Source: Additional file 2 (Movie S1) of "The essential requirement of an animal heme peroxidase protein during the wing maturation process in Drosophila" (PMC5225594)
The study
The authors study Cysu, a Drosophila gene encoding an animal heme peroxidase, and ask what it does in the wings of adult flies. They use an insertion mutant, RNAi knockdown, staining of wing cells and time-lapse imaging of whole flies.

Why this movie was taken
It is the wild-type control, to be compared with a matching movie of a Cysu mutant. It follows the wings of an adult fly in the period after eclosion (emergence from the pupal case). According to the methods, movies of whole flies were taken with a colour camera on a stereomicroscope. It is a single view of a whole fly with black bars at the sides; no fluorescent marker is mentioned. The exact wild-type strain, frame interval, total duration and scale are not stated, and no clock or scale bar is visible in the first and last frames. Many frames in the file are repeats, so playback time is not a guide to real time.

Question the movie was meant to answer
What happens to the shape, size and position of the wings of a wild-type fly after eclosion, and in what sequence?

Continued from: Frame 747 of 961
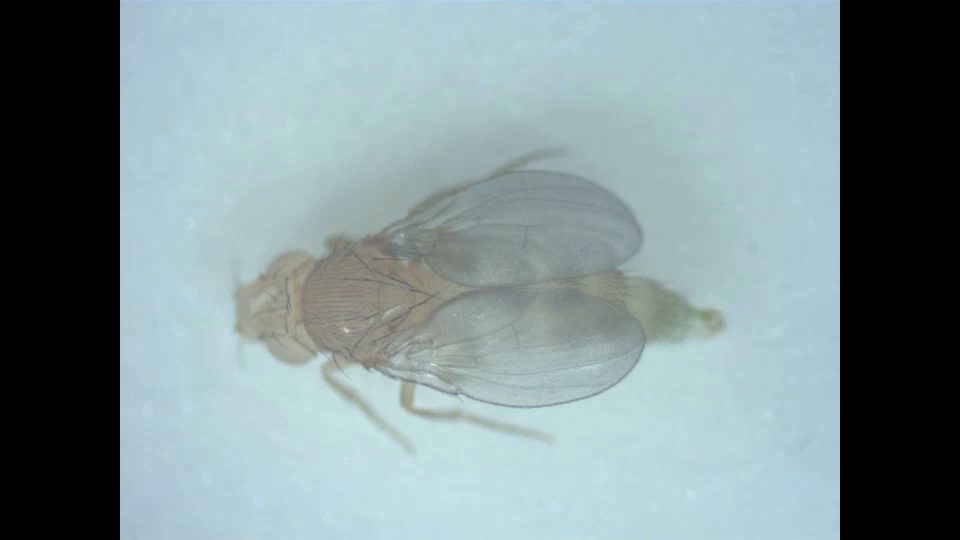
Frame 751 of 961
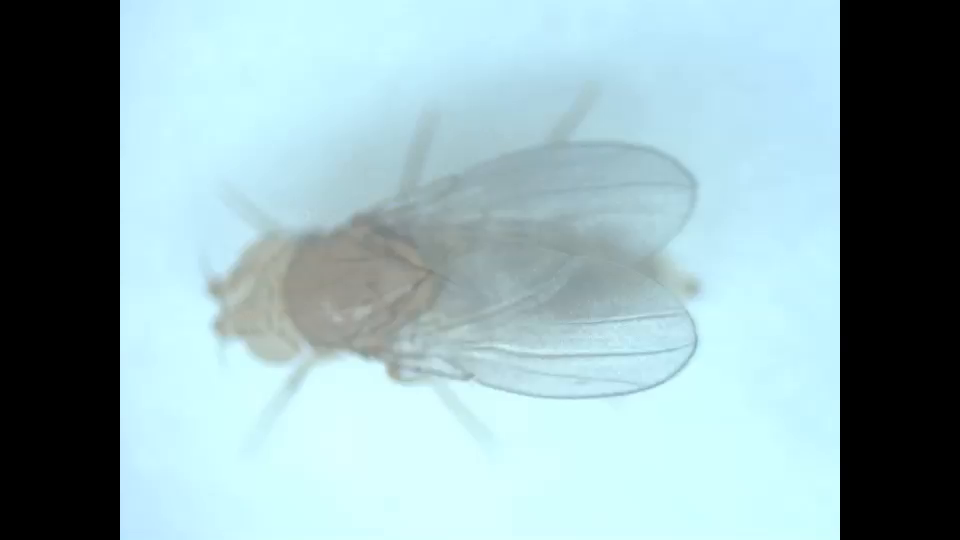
The wings have become somewhat longer, broader and flatter blades that meet and overlap over the abdomen. The fly is also shown slightly enlarged, but measured against the thorax the wings still gain about a tenth, reaching roughly 2.7 thorax lengths behind its front edge compared with 2.5 before. Their ends now lie almost level with the abdominal tip, which projected well beyond them. Much of that change comes from the abdomen, which is about a tenth shorter relative to the thorax, by contraction, curling or tilt. The sheets look thin, with long, nearly straight veins. Hemolymph pressure has probably spread the remaining stored area, and fluid may now be leaving the space between the surfaces. That thinning is a likely prelude to bonding, but not proof of it.

The wings' overlap suggests that hinge movement is bringing them toward the resting position. An abrupt change of pose, focus and lighting suggests a break in recording, so this step gives no speed and the order of spreading and overlap is unseen. It also prevents judgement of tanning, or of whether the fainter greenish material was excreted.

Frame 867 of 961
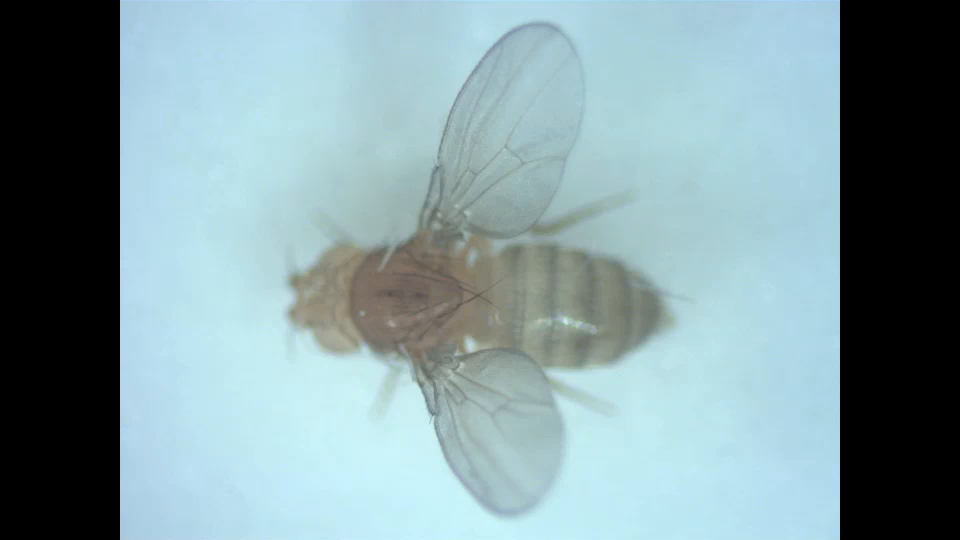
The wings have finished expanding, and after what is probably another break in the recording they reappear held out to the sides. At first they stay overlapped over the abdomen as flat blades, which the authors' caption calls fully expanded. Relative to the thorax they gain no more reach, while the abdominal tip briefly disappears beneath them and then peeps out again. Once spread, the better-presented wing looks about a tenth shorter relative to the thorax and its partner clearly shorter still, probably because both tilt out of the image plane; set blades would not be expected to shrink.

Both are now clear, even sheets with crisp veins and crossveins. This fits drained hemolymph and dorsal and ventral cuticles bonding after epithelial clearance, but neither is seen directly.

Dark bands now mark the tergites and the thorax looks darker. Changed lighting weakens the thorax comparison, but the banding suggests that pigmentation and tanning have advanced. The greenish material is no longer evident in the exposed abdomen, as expected if meconium was voided; in other work this is usually completed by about two hours after eclosion, mostly after wing expansion (PMC10448111). Opening the wings needs only hinge movement, either active or from anaesthesia, which commonly splays wings. It is not further expansion, and the outward swing itself was not recorded.

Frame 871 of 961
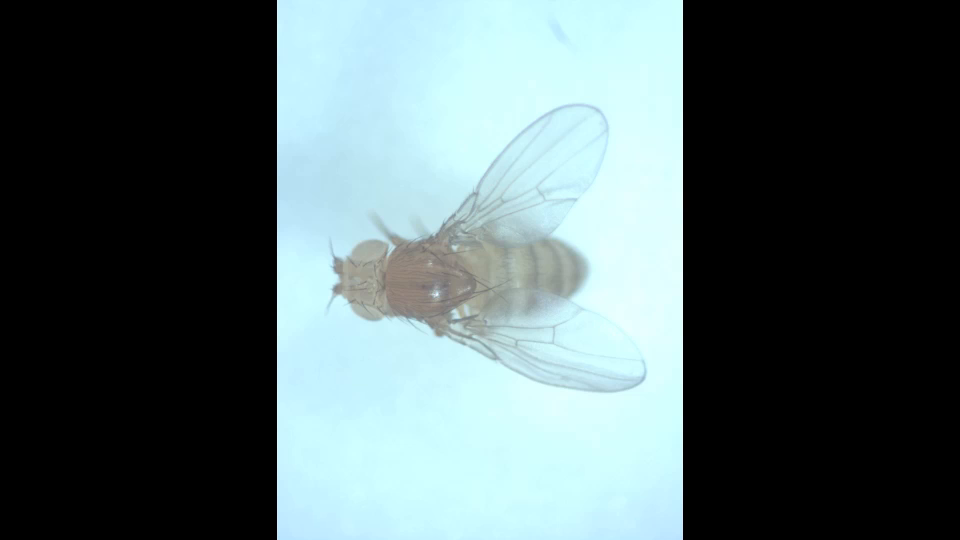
The fly now holds fully expanded, mature-looking wings, swept back from the sideways pose. The jump in framing and magnification marks another cut, so the hinge movement between poses was not recorded, and this could be a later time or even another pale-eyed fly. Relative to thorax length both wings look longer and nearly equal, and their tips lie level with or beyond the abdominal end. The wings were probably tilted toward the camera before, so this supports reading the partner's earlier shortness as foreshortening, not failed expansion.

The blades are clear and evenly thin, with crisp veins and no cloudy lobes. They keep their flat shape when moved, as expected if the dorsal and ventral cuticles have bonded and stiffened, although bonding itself remains unseen.

The abdomen looks much shorter relative to the thorax. Downward curl, contraction or loss of gut contents could each explain this, and its blur favours curl. Brighter light and changed focus prevent judging further tanning.

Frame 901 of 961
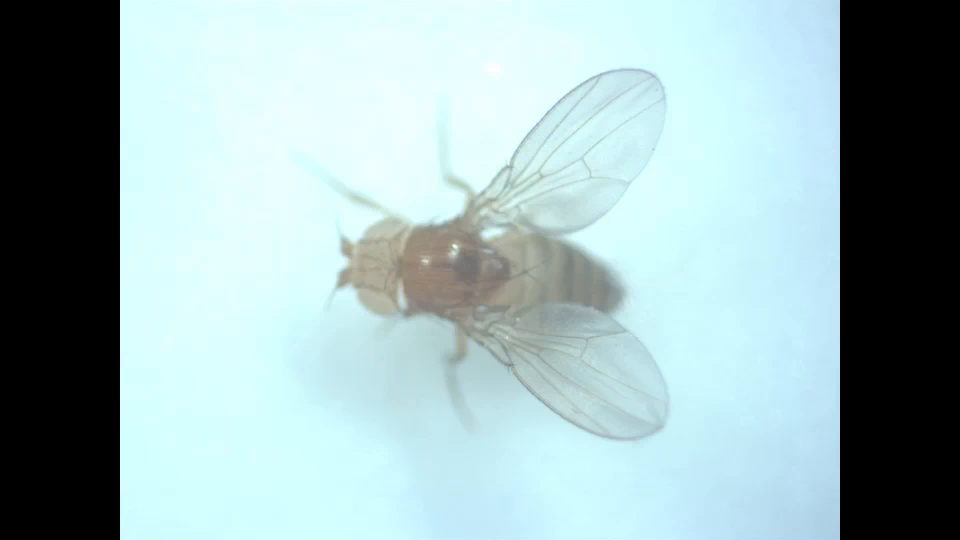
The fly holds its fully expanded wings in a more even, half-open spread, with no sign of further growth. It first stays still. Then a change of framing and scale marks another cut, so the movement into the new pose was not recorded, and the elapsed time and the fly's identity remain uncertain.

Relative to thorax length, both wings are about as long as before. One looks broader, probably because it now faces the camera more squarely. The slight crease near the posterior crossvein of the other wing is no longer evident, so it was probably a passing bend or glare. Both blades remain thin and clear, without cloudy pockets, as expected of bonded, stiffened cuticle with the cells cleared, though neither process is visible.

The abdomen looks more tapered, with darker, closer bands toward its tip. Further pigmentation is possible, but curl, tilt and changed exposure could also contribute. The legs now splay widely, a postural change that does not distinguish active stance from anaesthesia.

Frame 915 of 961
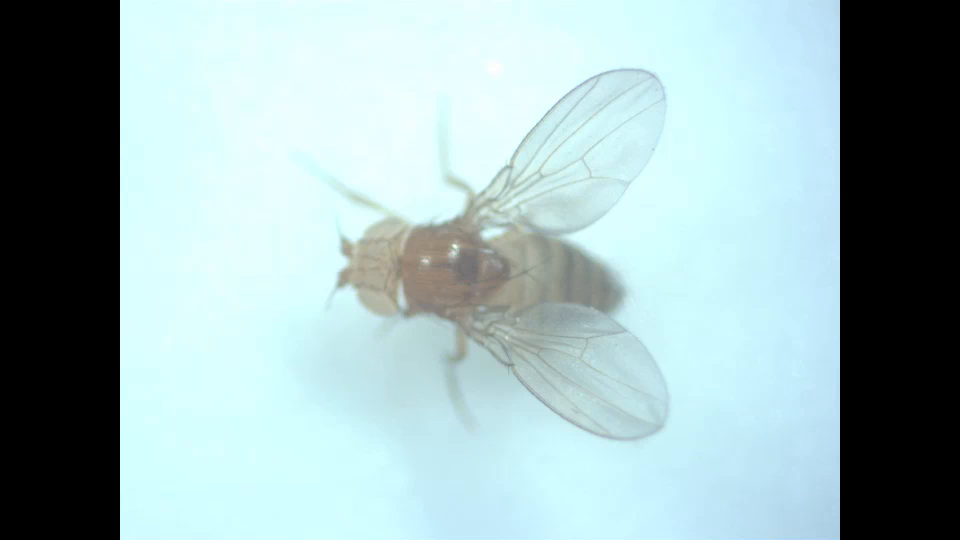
The fly and its wings do not visibly change: both blades keep the same half-open angle, outline and vein pattern, and the head, legs and abdomen hold exactly the same pose. The slightly crisper thorax and veins by the end come from image quality, so they are not evidence of further tanning or thinning.

Such complete stillness, without even an antennal or leg movement, suggests repeated frames of one moment or an immobilised fly. It therefore cannot test how long the wings stay stable. The view still shows the control endpoint, two flat, clear wings without blisters or retained folds, which is the condition expected once the dorsal and ventral cuticles have bonded. That bonding, and any contribution of Cysu to it, remains an inference to be tested against the mutant.

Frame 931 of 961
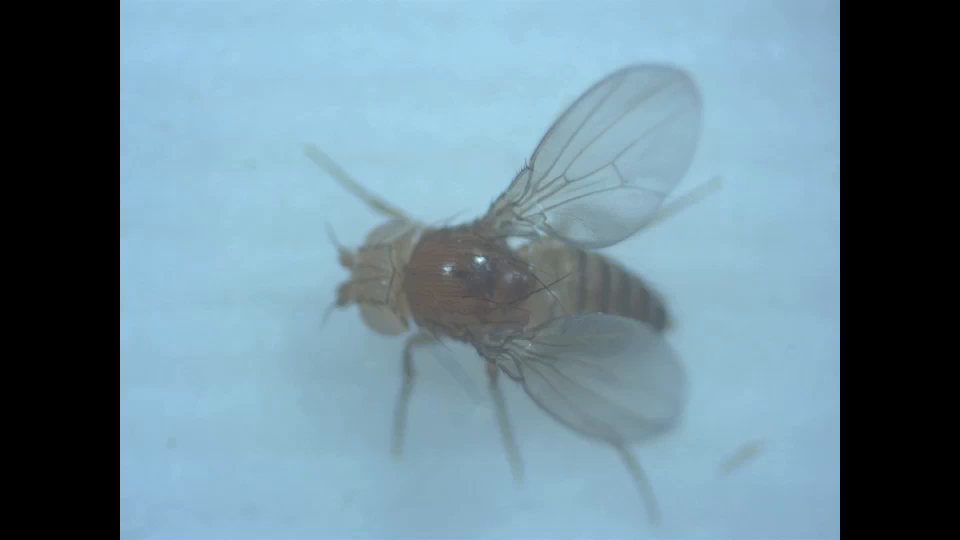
The fly keeps its fully expanded wings half-open and shows no further expansion, but its legs have a new pose, with both hindlegs now visible beyond the wings. The simultaneous change in lighting, magnification and background marks another cut, so the movement between poses was not recorded and the elapsed time is unknown.

Relative to the thorax, one wing is nearly as long as before, while its partner looks shorter and its tip and veins blur. That wing has probably tilted out of the focal plane by rotating at the hinge or with the body; shrinkage is unlikely in set cuticle. Both wings remain single translucent blades without returning pleats, as expected if dorsal and ventral cuticles are bonded. A bright patch near the trailing base of the sharper wing is probably glare on a curved surface, not a fluid blister.

The tergite bands look crisper, but focus and dimmer light prevent reading this as further tanning. The different leg arrangement makes repeated frames of one moment untenable across this interval, though it does not rule out anaesthesia.

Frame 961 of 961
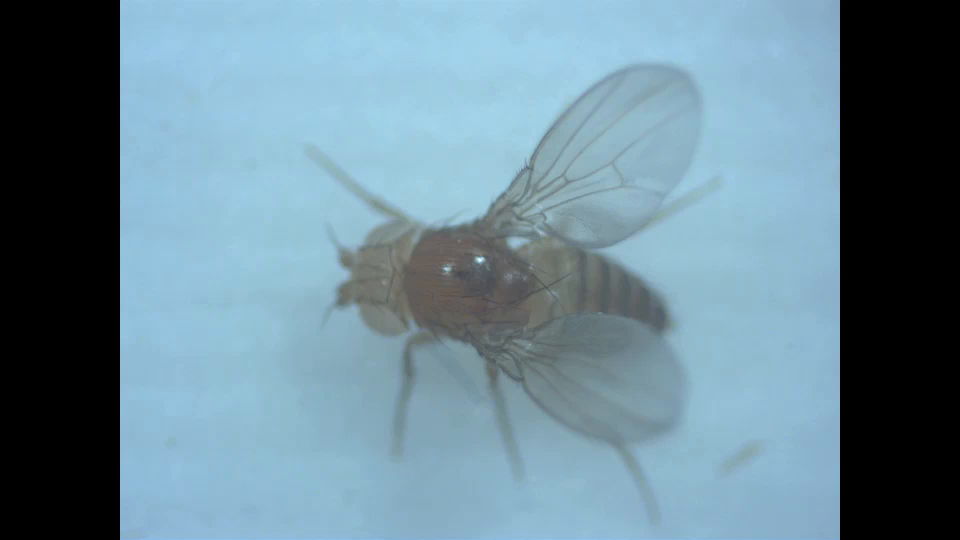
The fly and its wings do not visibly change through the end of the movie: both blades keep their half-open angle, outline and veins, and the legs, antennae and abdominal bands hold the same pose. With repeated frames in the file, this stillness cannot show how long the wings remain stable or whether the fly is anaesthetised. The bright patch near one wing's trailing base also stays put, so with no change of angle it cannot be tested further as glare or trapped fluid.

The control therefore ends with thin, clear, fully expanded wings. Across the movie, pleated pads filled and unfolded from the hinge and leading side, then the trailing and distal folds disappeared and the blades overlapped on the back, before reappearing spread after cuts. Hemolymph pressure probably drove expansion, with epithelial clearance and cuticle bonding fixing the shape. Neither clearance, bonding nor Cysu's action is visible, so its role must come from comparison with the mutant.

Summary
A newly emerged fly turns pleated wing sacs into flat blades, probably by forcing hemolymph between their dorsal and ventral surfaces while the cuticle is still extensible. The movie is a series of 32 still views, each held for about 30 frames. The wings are folded pads at frames 1–27 and broad pouches by 31, open first near the hinge and leading margin. From 31 to 555 they lengthen, broaden and smooth in small, uneven steps, while the distal part apparently stays tucked under. The abdomen appears to shorten gradually from 151 to 421, is long again at 451, then shortens and re-extends repeatedly at 571–747, as pumping would produce, although curling or tilt could look similar. By 751, after a probable cut, the wings are flatter, overlapped over the back and about a tenth longer relative to the thorax. From 841 to 961, across further cuts, they appear spread, clear and crisply veined, and the abdomen is banded. Epithelial clearance and cuticle bonding probably fix this shape in normal wings, and Cysu is thought to help that bonding (PMC4654585), but none of this is visible. Real times are unknown because no clock is shown and the time between stills is not given.

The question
The movie answers the question partly. Shape and size are clear in outline: pads (frame 1) become rounded pouches (31–271), then smoother sacs (435–555), narrower rounded blades with visible veins (571–747), and full-sized flat blades (751) that gain no more reach at 781 and remain clear and veined through 961. Wing reach behind the thorax front rises from about 1.7 to 2.0 thorax lengths in the first step, to about 2.5 by 571, and to about 2.75 by 751. Position is also shown: the wings lie along the back with bent tips, meet at the midline, part slightly at 571–691, overlap over the abdomen at 751–839, and are held out or half-open from 841. The order of the last steps is less certain, because probable cuts hide the final spreading and the outward swing, and anaesthesia might explain the spread pose. Durations, rates and bonding cannot be judged here.

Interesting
First, the abdomen shortens by about a tenth and lengthens again in repeated cycles (571–747) while the wings keep their size. The pulses may maintain pressure or flatten tissue, with stretched cuticle or trapped fluid preventing recoil. I am moderately sure of the cycles, although each state is a single still, and less sure of pumping. Side-view imaging at known intervals with hemolymph tracer, with and without silencing abdominal motor neurons, would test this.

Second, one wing reaches slightly farther at 435–481 and its partner catches up by 555. Local fold resistance could delay one wing under shared pressure. Confidence is low, because the lead is only about 2–5% of a thorax length and the body pivots. In the authors' matching mutant movie one wing opens far ahead of its partner and both stay creased, so the two wings can be uncoupled. Measuring both wings in tethered flies would separate delay from tilt.

Third, the body stays pale through 747, when the wings are already large, but bands are evident once the abdomen is uncovered at 841. Visible tanning may lag expansion. Bursicon promotes both in other work, yet blocking its receptor in some peptidergic neurons disturbs pigmentation and leaves wing expansion normal (PMC7029472), so the two can be separated. Confidence is moderate, because lighting changes, the wings hide the abdomen from 751 to 839, and fly identity across cuts is uncertain. Fixed-exposure imaging of one fly, with timed bursicon manipulation, would test the lag.

